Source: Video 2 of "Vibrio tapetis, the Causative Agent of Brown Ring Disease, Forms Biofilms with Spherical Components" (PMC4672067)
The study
V. tapetis causes Brown Ring Disease in clams. The authors grow several strains on glass under flowing medium and use light, confocal and electron microscopy to describe how the bacteria live on a surface and how culture conditions affect this.

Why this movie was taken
It is one of two time-lapse movies, one per strain, covering the early hours on glass. This one shows strain LP2, a wild-type strain isolated from a wrasse fish; the companion shows a clam strain, CECT4600. In the general protocol, bacteria settle for 2 h without flow on a coverslip, then Zobell medium flows at 2.5 ml/h, at 18°C. The frames are a single greyscale panel that looks like transmitted light; no fluorescent marker is described for it. One image was taken every 10 min on a confocal microscope; the printed clock runs from 0 to 57974 s (about 16 h). The paper does not say exactly when clock zero falls relative to the settling step. No scale bar.

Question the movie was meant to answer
What do the bacteria do on the glass over these hours, and does their number, movement or arrangement change?

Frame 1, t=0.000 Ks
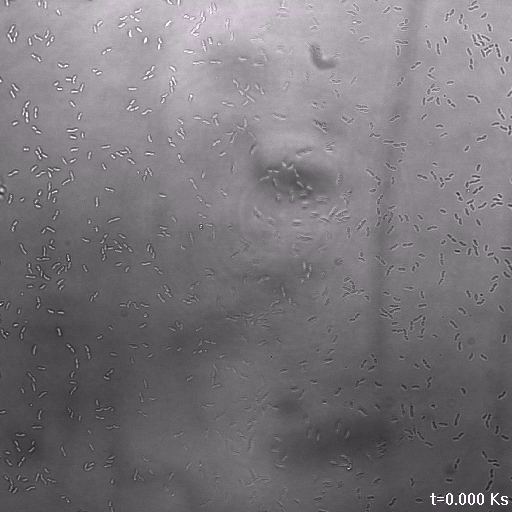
The system is a founding population of *Vibrio tapetis* LP2 on glass, the stage from which a biofilm could grow. These are Gram-negative rods. In other vibrios, a polar flagellum brings cells to a surface, pili and adhesins hold them there, and secreted polysaccharide, protein and DNA later bind the descendants together; whether LP2 follows that route is what the movie can help test. Flowing Zobell medium supplies nutrients and carries off poorly held cells, so the number on the glass will reflect division and new arrivals set against detachment.

At clock zero the population is a sparse single layer: several hundred rods lie flat in one plane at all orientations, with bare glass between them, as expected after cells settle at random. Many are paired end to end or pinched at the middle, and a few form short chains, so the cells were probably dividing recently or still are. Small loose groups occur, but there are no compact microcolonies or layered clusters. Cells look bright on one side of the field and dark-bodied on the other because focus varies across the glass, so this does not indicate two cell types. One frame cannot show which cells are firmly attached, motile or growing.

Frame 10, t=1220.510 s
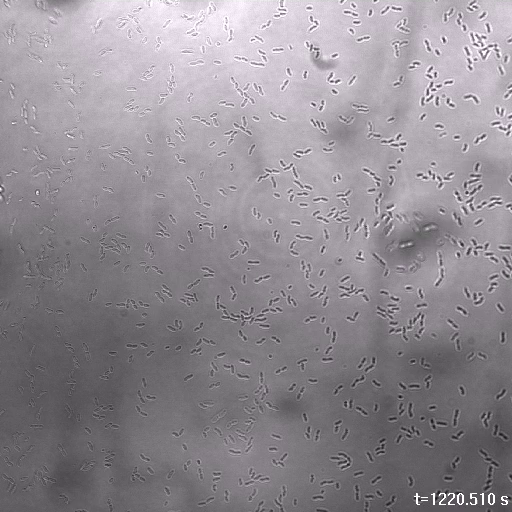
LP2 is mostly staying put: over 20 minutes the loose groups, short chains and isolated rods can be matched one by one, and 77 of 80 rods followed where focus is best still lie on the same spot. Their bodies are therefore held on the glass, not swimming or sliding along it; attached cells of strain CECT4600 also show no swarming or twitching (PMC6313714). Pili, adhesins or early matrix could be the tether, but transmitted light cannot tell these apart. Fast swimmers would be missed between images taken 10 minutes apart.

Growth is already under way. Rods lengthen and stay pinched, and a few two-lobed rods now look like daughters lying at a slight angle, as if parting while still anchored. Total rod length rises by about a quarter or more in the sharper part of the field; part of that comes from better focus, but it fits a cycle of roughly an hour. One pair seems to have become a single shorter rod, possibly because a daughter left. No new cluster forms.

The same rods have changed from bright or faint to dark-bodied as focus shifted, which supports the earlier reading of one cell type; the drifting shadow likewise alters the look of cells it crosses.

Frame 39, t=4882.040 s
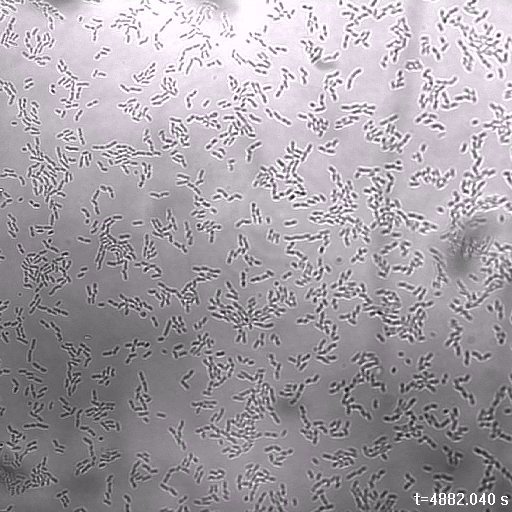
LP2 is now colonising the glass mainly by growing in place. Over this hour the total length of attached rods has doubled (1.9- to 2.1-fold), steadily rather than in a burst, and the gain is concentrated where cells already sat. Loose groups and chains have become denser patches of pinched rods, while the bare glass between them gains few new singles, so division with daughters retained explains the rise better than settlement from the flow. Many cells therefore complete a cycle in about an hour, though a few isolated rods have changed little.

Daughters first line up end to end, then kink or slip alongside each other, turning chains into fans and side-by-side packs. Elongating cells probably push against neighbours whose adhesion resists sliding. Nearly all patches remain one cell thick, and some neighbours are merging. The drifting shadow has come to rest over one group, whose rods look blurred beneath it but hold their places and multiply like the others. Its source is probably debris, a bubble or a cell clump lying above the attached layer. Any matrix is invisible here.

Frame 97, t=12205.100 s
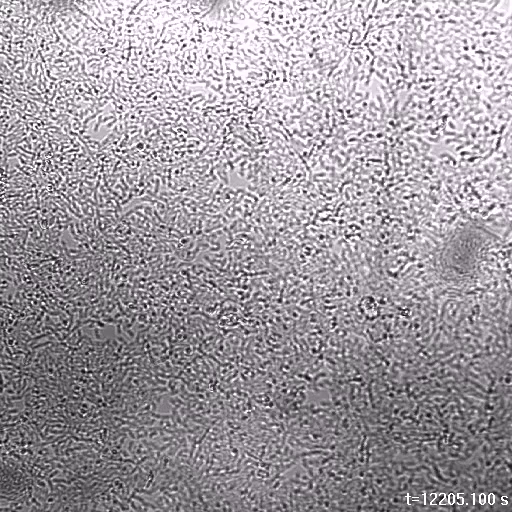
LP2 has turned scattered patches into a nearly continuous carpet in two hours. Patches spread outward, fused into a network around 8,500 s, then closed the enclosed bare areas from their margins, leaving only small islands of glass. The length of rods lying in plane rose about twofold, mostly within the first 70 minutes, and then levelled off as glass ran out. A few rods appeared inside gaps, so arrivals or local movement may have helped, but growth in place with daughters retained dominates.

Crowding is now changing the arrangement. Two more doublings at the earlier pace would give four times the cells, more than the doubled in-plane layer holds, so later daughters have probably been tipped, stacked or lost to the flow. Neighbouring rods lie parallel in small domains, and compact dark dots have multiplied since patches merged. These are probably rods tipped end-on or pushed above the first layer; in *V. cholerae*, compression by growing neighbours does this (PMC8599862). Spherical bodies reported on *V. tapetis* biofilms (PMC6313714) are another possibility. One focal plane cannot measure thickness.

The resting shadow has kept its size while rods beneath it packed together, as expected for debris, a bubble or an inert clump above the layer.

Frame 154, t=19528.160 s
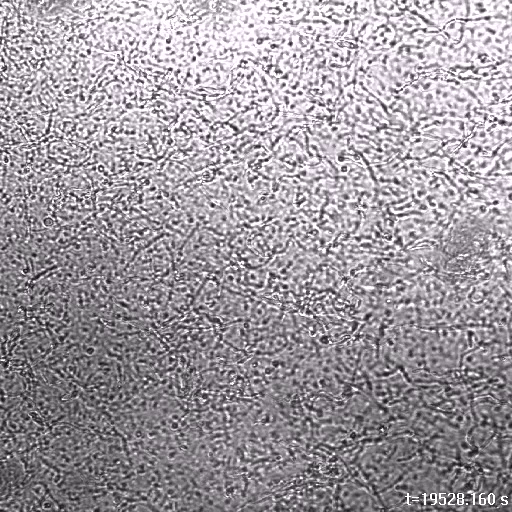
LP2 has run out of bare glass and is probably now growing upward. The last gaps closed within about 20 minutes, and for the rest of these two hours the change is in texture rather than coverage. Single rods are harder to separate, and long, winding threads, many rod-lengths long, build up gradually across the carpet. They cross the finer pattern beneath and have sharper, brighter edges, which suggests a second level of cells.

The threads are probably chains of daughters that stayed joined, or rows of rods squeezed out of the first layer; filamentous cells or matrix strands are also possible. Their arrangement differs between images, so the upper material seems less firmly held than the founders were, although focus could add to this.

At the earlier pace, cell number would have quadrupled. Extra cells must be stacking or leaving in the flow, or division has slowed; one plane cannot separate these. The resting shadow stays the same size while threads appear across it, so its source is probably not a growing colony.

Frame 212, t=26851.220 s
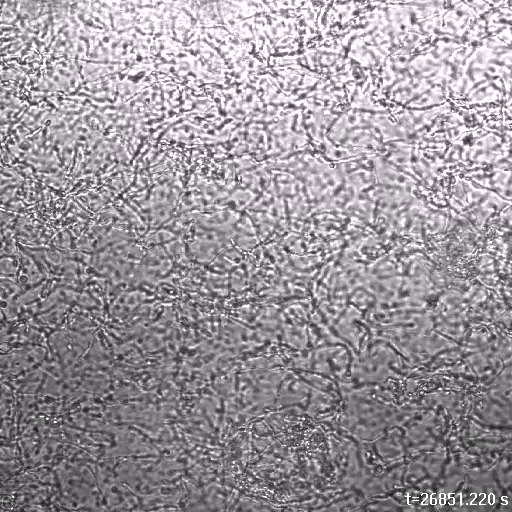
LP2 is probably thickening into a layered biofilm with a loose, rearranging top. Over these two hours, the fine carpet of separate rods gives way to a coarse mesh of threads, first on the side where threads were already dense and across the rest of the field by about 25,000 s. The rods between threads blur, as expected if material accumulates above the first layer, although a slow focus shift or cell loss could contribute.

Individual threads rarely persist over 20 minutes, so upper cells are being displaced, replaced or washed away, while the mesh as a whole is retained. Joined daughters or filamentous cells would explain the threads; matrix could entangle them but is not visible.

A grainy cluster appears around 22,000 s and becomes a rounded tangle bordered by curved threads, perhaps an early mound or trapped aggregate. Threads also bend around the resting shadow, so the body casting it probably reaches down to the upper cells; debris or a cell clump now fits better than something far above them. Height and division rate remain unmeasured.

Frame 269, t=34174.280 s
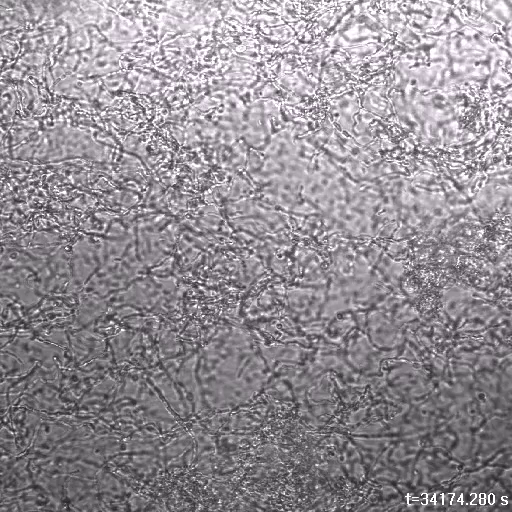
LP2's biofilm is becoming patchy: its loose upper cells are gathering into clumps and cords instead of spreading as an even mesh. Over these two hours, threads increasingly converge on shared strands and knots. Between them, smoother areas open up where only blurred dots and rods show, clearest from about 30,000 s. Those areas are probably not bare glass, because cell-like texture persists beneath. Flow could be sweeping loose chains together or stripping some away, while adhesion or unseen matrix holds the entangled ones; uneven height through one focal plane could add to the contrast.

Grainy masses spread at the same time. The rounded tangle loses its border of curved threads within about 20 minutes, but its grainy interior broadens into a wide, diffuse zone, so a trapped, growing aggregate fits better than a discrete mound. Similar material builds over and around the old blurred patch, mostly after 31,000 s, so that site may help anchor cells. These masses are probably many small rods piled several deep, though trapped debris or lysed cells could look alike. Growth and capture cannot be separated here.

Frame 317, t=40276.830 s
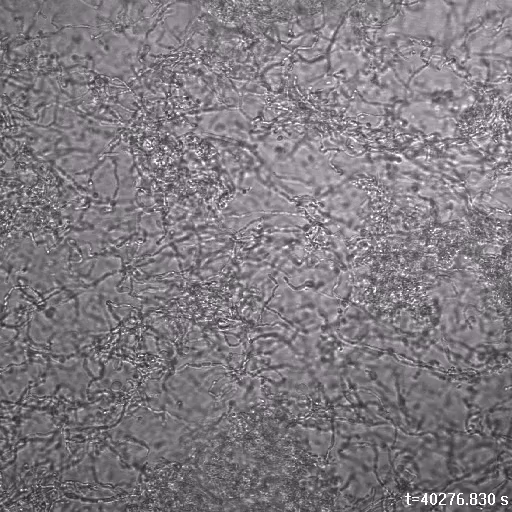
LP2's biofilm is sorting into two kinds of cell arrangement: dense grainy masses that stay put and a shifting network of threads between them. One mass spreads steadily over its surroundings, sending out a tongue by about 37,800 s that then broadens. Another already broad mass roughly holds its extent, while patches within the former mesh become grainier. Gradual advance from fixed sites favours local growth with cells retained, though rods or chains caught from the flow could add to the margins. Matrix probably helps hold these masses but cannot be seen.

The threads still rearrange between images, yet the cords between the masses tend to recur in the same regions, as if pinned at knots while their free lengths move. The smooth areas between cords grow only a little until the final image, where the mesh suddenly looks more open with longer separate threads. The illumination changes in that same image, so the sudden opening cannot be credited to cell loss; the slower widening before it fits loose cells gathering into clumps or washing away. Blurred cells remain beneath, so this is not clear evidence that the biofilm is detaching from the glass.

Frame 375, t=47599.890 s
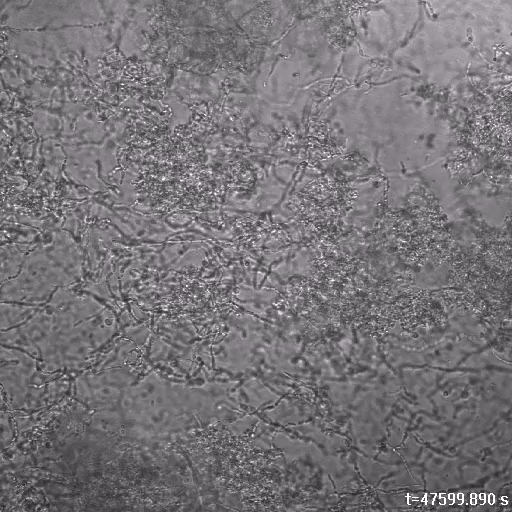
LP2's biofilm is separating into lobed clumps with clearing channels between them. The grainy masses broaden gradually, and the narrow tongue noted earlier becomes a thick lobe by about 45,000 s, while threads thin out beside it. Growth with daughters retained probably feeds these clumps, and they may also gather in neighbouring threads; invisible matrix could bind both.

The clearest channel starts as a small gap near 44,000 s and widens steadily. Threads cross it, some ending on the clumps, but most of those bridges are gone by the end, so chains have probably been pulled in, broken or washed away. Few blurred rods remain in its smooth centre, so cells may now be leaving the glass there, weakening my view that open areas still hold a basal layer; focus above that layer could look the same.

My "stay put" was too strong: one broad mass divides into a sharp lobe and a darker, blurred part whose densest region shifts by about a quarter of the field from about 42,700 s. A second mass at the opposite edge of the field darkens and blurs over the same period. Both are probably thick material that is rising out of focus, deforming or only loosely held.

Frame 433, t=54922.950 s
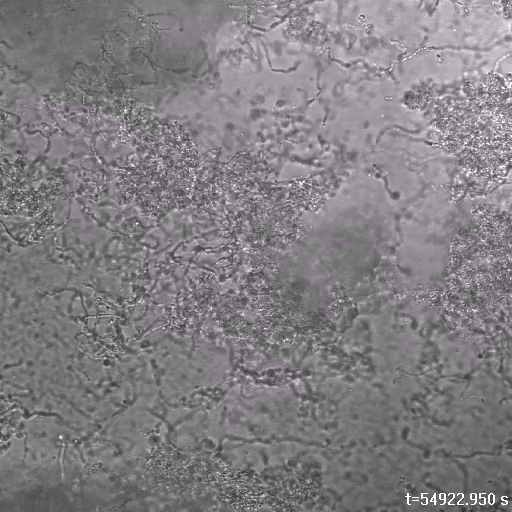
LP2's biofilm is probably losing its grip locally, with whole clumps lifting from the layer in view. At the lower end of the clear channel, a strip behind the lobe blurs first, by about 49,400 s. The lobe itself is still grainy at about 51,000 s, blurs by 52,500 s, and is a smooth dark shadow by the end. A larger mass at the field's edge, already dark and blurred, spreads its shadow and loses nearly all its fine texture over the same two hours. Clumps between and beside them keep sharp rods, so a field-wide focus change is unlikely. The cell masses are probably still there but above the focal plane, their bases peeled or stretched from below; upward growth alone would not readily erase the rods beneath. Detachment into the flow is not shown.

The channel extends along the lobe as it blurs. Threads crossing it change or vanish between images, so these bridges are short-lived, while the facing lobe and its knob persist, probably better anchored. Elsewhere the mesh thins further, though blurred cells remain. Retained growth thus no longer guarantees retained clumps: cohesion within a clump may outlast its attachment, perhaps through unseen matrix.

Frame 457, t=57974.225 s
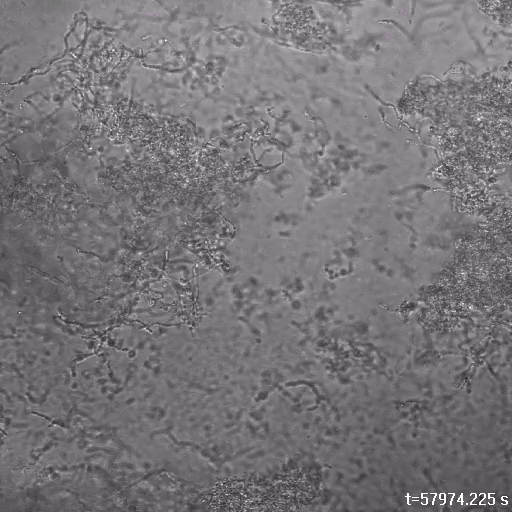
LP2's biofilm has now lost its hold over part of the glass, and the lifted masses leave their sites abruptly, one after the other. The large shadow at the field's edge disappears between 54,900 and 55,500 s, leaving open ground with threads and small clumps. The shadow beside the channel is still there at about 56,100 s but gone ten minutes later, along with much of the grainy mass and mesh next to it. The channel becomes a broad clearing holding small groups and blurred rods, too few to match the biomass lost.

In that second step, a new shadow appears on the opposite side of the remaining central mass, then spreads and grows fainter. The clump may have swung or folded over its neighbour while still joined to it, although it could have washed away and the shadow be other material lifting. Flow drag on thick, cohesive masses is the probable force; active dispersal cannot be excluded.

The facing mass keeps its edge and sharp rods, so anchoring differs locally. The lower clump also loses part of its extent. Over 16 hours, LP2 has gone from retained growth to clumping and then patchy loss.

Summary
*V. tapetis* LP2 colonises glass by growing in place, then reorganises into clumps that partly lose their hold. At clock zero the founders are scattered single and paired rods, and over the first 20 minutes nearly all stay put while already lengthening. Between 1,200 and 4,900 s their total length doubles, mostly inside existing groups, so attached cells divide about hourly and keep their daughters. Patches fuse around 8,500 s, form a near-continuous carpet by 12,200 s and close the last gaps soon after.

With no glass left, growth probably turns upward. Winding threads appear, becoming a field-wide, shifting mesh by about 25,000 s. From about 30,000 s the threads gather into cords while grainy masses of small rods spread. From about 42,700 s two masses darken and blur, and after 44,000 s a channel widens between clumps. A third clump blurs by 52,500 s, so several are probably lifting. The shadow at the field's edge vanishes by 55,500 s, and the one beside the channel leaves its site after 56,100 s. Adhesion, cohesion and flow drag probably set this outcome; matrix was never visible.

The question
The movie answers this partly. Number is clear early: attached rods multiply until they cover the glass (0 to 12,205 s). After that, stacked cells cannot be counted in one plane, and local biomass falls at the end (47,600 versus 57,974 s).

Movement is answered for attached cells: founders stay in place, whereas later threads rearrange between images (26,851 s onward) and lifted clumps vanish or are displaced at the end. Swimming would be missed at 10-minute intervals.

Arrangement changes most clearly: scattered rods, carpet, thread mesh, then separated clumps with clearings. In the companion movie, CECT4600 starts sparser, covers most of the glass by about 43,200 s and stays an even carpet of rods to about 69,000 s, without a thread mesh or clearings. Founder number and time since closure also differ, so this is not yet a strain effect. Biofilm thickness and the cause of loss remain open.

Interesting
1. LP2 forms long threads just as bare glass runs out (about 12,200 to 26,900 s). Crowding or nutrient limitation might block daughter separation or cell division, but CECT4600 stayed crowded for hours without such a mesh, so crowding alone may not suffice. I am confident of the timing, but unsure of the cause or whether threads are chains or filaments. Membrane and DNA stains would show septa; matching founder density between strains and varying medium would test the trigger.

2. Small-rod masses and threads coexist to the end. They could be two physiological states, or one population sorted by entanglement and local growth. The contrast is clear; distinct states are a guess. Mixing two fluorescently tagged LP2 populations would separate clonal growth from capture, and single-cell reporters would test for states.

3. Clumps seem to lift as units while the facing mass stays sharp-edged and anchored. Cohesion may outlast basal adhesion, giving patchy loss. I am moderately confident, since height was not measured. Confocal stacks with matrix stain, flow steps and matrix-degrading enzymes could separate shear from active dispersal.

